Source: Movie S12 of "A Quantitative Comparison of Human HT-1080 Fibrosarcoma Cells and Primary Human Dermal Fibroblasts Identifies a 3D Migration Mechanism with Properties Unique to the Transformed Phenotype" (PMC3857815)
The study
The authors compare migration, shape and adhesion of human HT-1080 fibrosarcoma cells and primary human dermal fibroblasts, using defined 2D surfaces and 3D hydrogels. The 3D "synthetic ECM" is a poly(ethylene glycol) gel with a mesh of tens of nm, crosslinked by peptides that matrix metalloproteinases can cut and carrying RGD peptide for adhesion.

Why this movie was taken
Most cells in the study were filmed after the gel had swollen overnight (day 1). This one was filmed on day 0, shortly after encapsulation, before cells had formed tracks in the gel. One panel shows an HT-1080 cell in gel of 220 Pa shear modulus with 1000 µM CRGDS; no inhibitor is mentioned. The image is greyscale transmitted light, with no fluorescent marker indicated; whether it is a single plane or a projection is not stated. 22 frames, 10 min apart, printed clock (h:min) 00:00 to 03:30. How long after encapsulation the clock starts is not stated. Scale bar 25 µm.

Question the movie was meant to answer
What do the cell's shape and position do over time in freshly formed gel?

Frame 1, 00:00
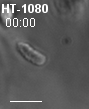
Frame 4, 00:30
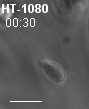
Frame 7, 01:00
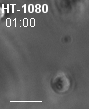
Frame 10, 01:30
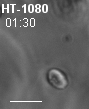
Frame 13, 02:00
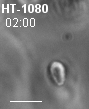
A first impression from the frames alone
The hourglass waist forms inside space the cell had already opened at full width. Seen: at 00:10 the cell is a compact rear, a narrow granular neck and a faint rounded lobe. The neck overlaps the region the roughly 10 µm wide rod occupied at 00:00; only the lobe lies mainly beyond the old tip and off its lower flank. Inference: a pore in intact gel is then a poor explanation for the waist, which weakens the notes' 'tight spot' reading. A cell-made constriction (a cortical actomyosin ring, or a large bleb-like front into which the body is pumped) would fit, as would elastic spring-back of the gel or a neck diving in depth. If cell-made, the nucleus and contents would be driven through a constriction set by the cortex rather than the mesh.

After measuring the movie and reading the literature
Cell narrows behind a bleb in cleared space
In one frame of one film, a cancer cell crawling through gel shows a narrow, grainy neck beside a smooth bulge, mostly where the cell looked wider ten minutes earlier; an uncut gel hole is an unlikely cause, but a view in one plane cannot prove a true pinch, and the paper already shows this moment as blebbing.

What cannot be settled comes first. Whether the cell, the gel or the optics made this neck needs depth, a gel marker and a myosin reporter, and the movie has none. It is 1 frame of 22, in one cell.

What is seen: a smooth rod at 00:00, a compact rear with a grainy neck and a dim smooth lobe at 00:10, and a plump oval at 00:20. A fixed speck moves under 1 µm between the first two frames. Rim to rim, the rod was 8.0-8.4 µm wide over its front half; at 00:10 the same ground measures 6.8-6.9 µm where no lobe overlaps and about 5.5 µm further on. By hand outline, 94% of the neck lies within the old rod, or 80% by a stricter outline, with a full range of 63-100% under small shifts; the lobe lies mostly outside. So the reader's placement holds. The waist is shallow: about 2 pixels narrower over 2-3 µm before the lobe joins it.

A hole in uncut gel is therefore a poor cause for most of this neck, as far as a flat projection can show. The best account is a wrinkled front drawing in while a bleb fills beside it. Movie S6, in a related gel, shows a leading bulge about 8 µm wide shrinking on its own ground as the body advances: one cell, one measured column. Movie S7 and Figure S5 show similar wrinkled fronts.

Several results go the other way. In Movie S7 one front, at one moment, is 14, 21 or 24 pixels wide depending on focal plane, so a neck seen in one plane may be wider in another; I raised the depth rival to 25%. In Movies S3 and S11, 0 of 2 waists clearly formed in wide open space; both fit a narrow exit. A discrete ring is little supported: the neck is long, and the paper reports myosin IIb apparently depleted in constrictions. The non-adhesive control offers no comparable migrating cell. Passage of the nucleus is not visible, so the reader's last inference is untested.

The paper prints these three frames as Figure 4G, '3D Blebbing', arrow on the lobe, and explains such features by contractility and pressure. It also reports constriction rings and contracting bleb-like fronts. Myosin-rich bleb necks and belt-like cortical constriction are known in other cells. What remains new is the footprint comparison, for one frame of one cell: a sound remark on an event the authors had already selected and explained in much the same way.

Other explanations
(1) Depth or focus effect, about 25% (raised after): the front tilts or spreads out of focus, so the in-focus part looks narrow. For: dim lobe; contrast changes by frame 3; in S7 frame 80, row 44, the same front measures 14, 21 and 24 px in three consecutive planes (halo included, 29 px = 25 µm), and at row 48 16, 12 and 20 px. Against: the neck is as sharp as the rear in frame 2; the speck hardly changes; in S7 frames 140 and 160 most front rows differ by only a few px between planes.
(2) Gel spring-back or partly cut gel, about 8%. For: elastic 220 Pa gel, no gel marker. Against: the cell front must yield or withdraw first. Not testable here.
(3) Discrete contractile ring, about 4%. For: the paper reports rings (Fig. 5A,B). Against: a neck about 8 µm long, one frame, no sharp ring line such as S11 frame 27 shows; myosin IIb reported apparently depleted in constrictions.
(4) Pore in intact gel at the neck, about 3%. Against: 63-100% of the neck lies on former cell ground under every outline and shift tried. For, elsewhere: in S11 the waist at 06:30 sits at the old front wall where a small front emerged 15 min earlier, and in S3 a slender protrusion preceded the body.

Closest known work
Nearest: PMC3857815 (source, opened): same cell and frames as apparent blebbing, plus contracting bleb-like fronts and constriction rings in similar gels. Left as new: only the footprint comparison, in one frame.
PMC8253594 (opened, passages on bleb necks): in confined melanoma cells myosin concentrates at the leader-bleb neck. Same: a cell-made neck behind a large bleb. Differs: confinement device, leader bleb, no degradable gel.
PMC4328143 (opened, passages): stable-bleb zebrafish cells, cortical tension acting as a belt-like constriction unit. Differs: cell type, stable pear shape.
PMC7480866 (abstract only, not opened): simulated rear-squeezing by contraction of cortex and matrix at the rear.

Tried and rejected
Stage drift as the cause: rejected (speck shift under 1 µm). Whole-cell texture masks and gradient-extent widths depend on threshold and include the halo. The rim finder failed at frame 3, s = 9-16, and at frame 1, s = 2. In S6, columns 56 and 60 and the per-frame width scan failed (background counted as cell), so the waist itself was not measured there; only column 64, through the bulge, is used. S7 plane widths include halo and, on body rows, often saturate near the panel width; only front rows are quoted. S11 masks place the waist no better than about 2 px. The overlap outlines are hand-drawn; the stricter one lowered the neck overlap from 94% to 80%. S9 (collagen) and S10 (blebbistatin) not opened: the movie limit was used, and S10's projections at 15 min are a poor test of a neck.

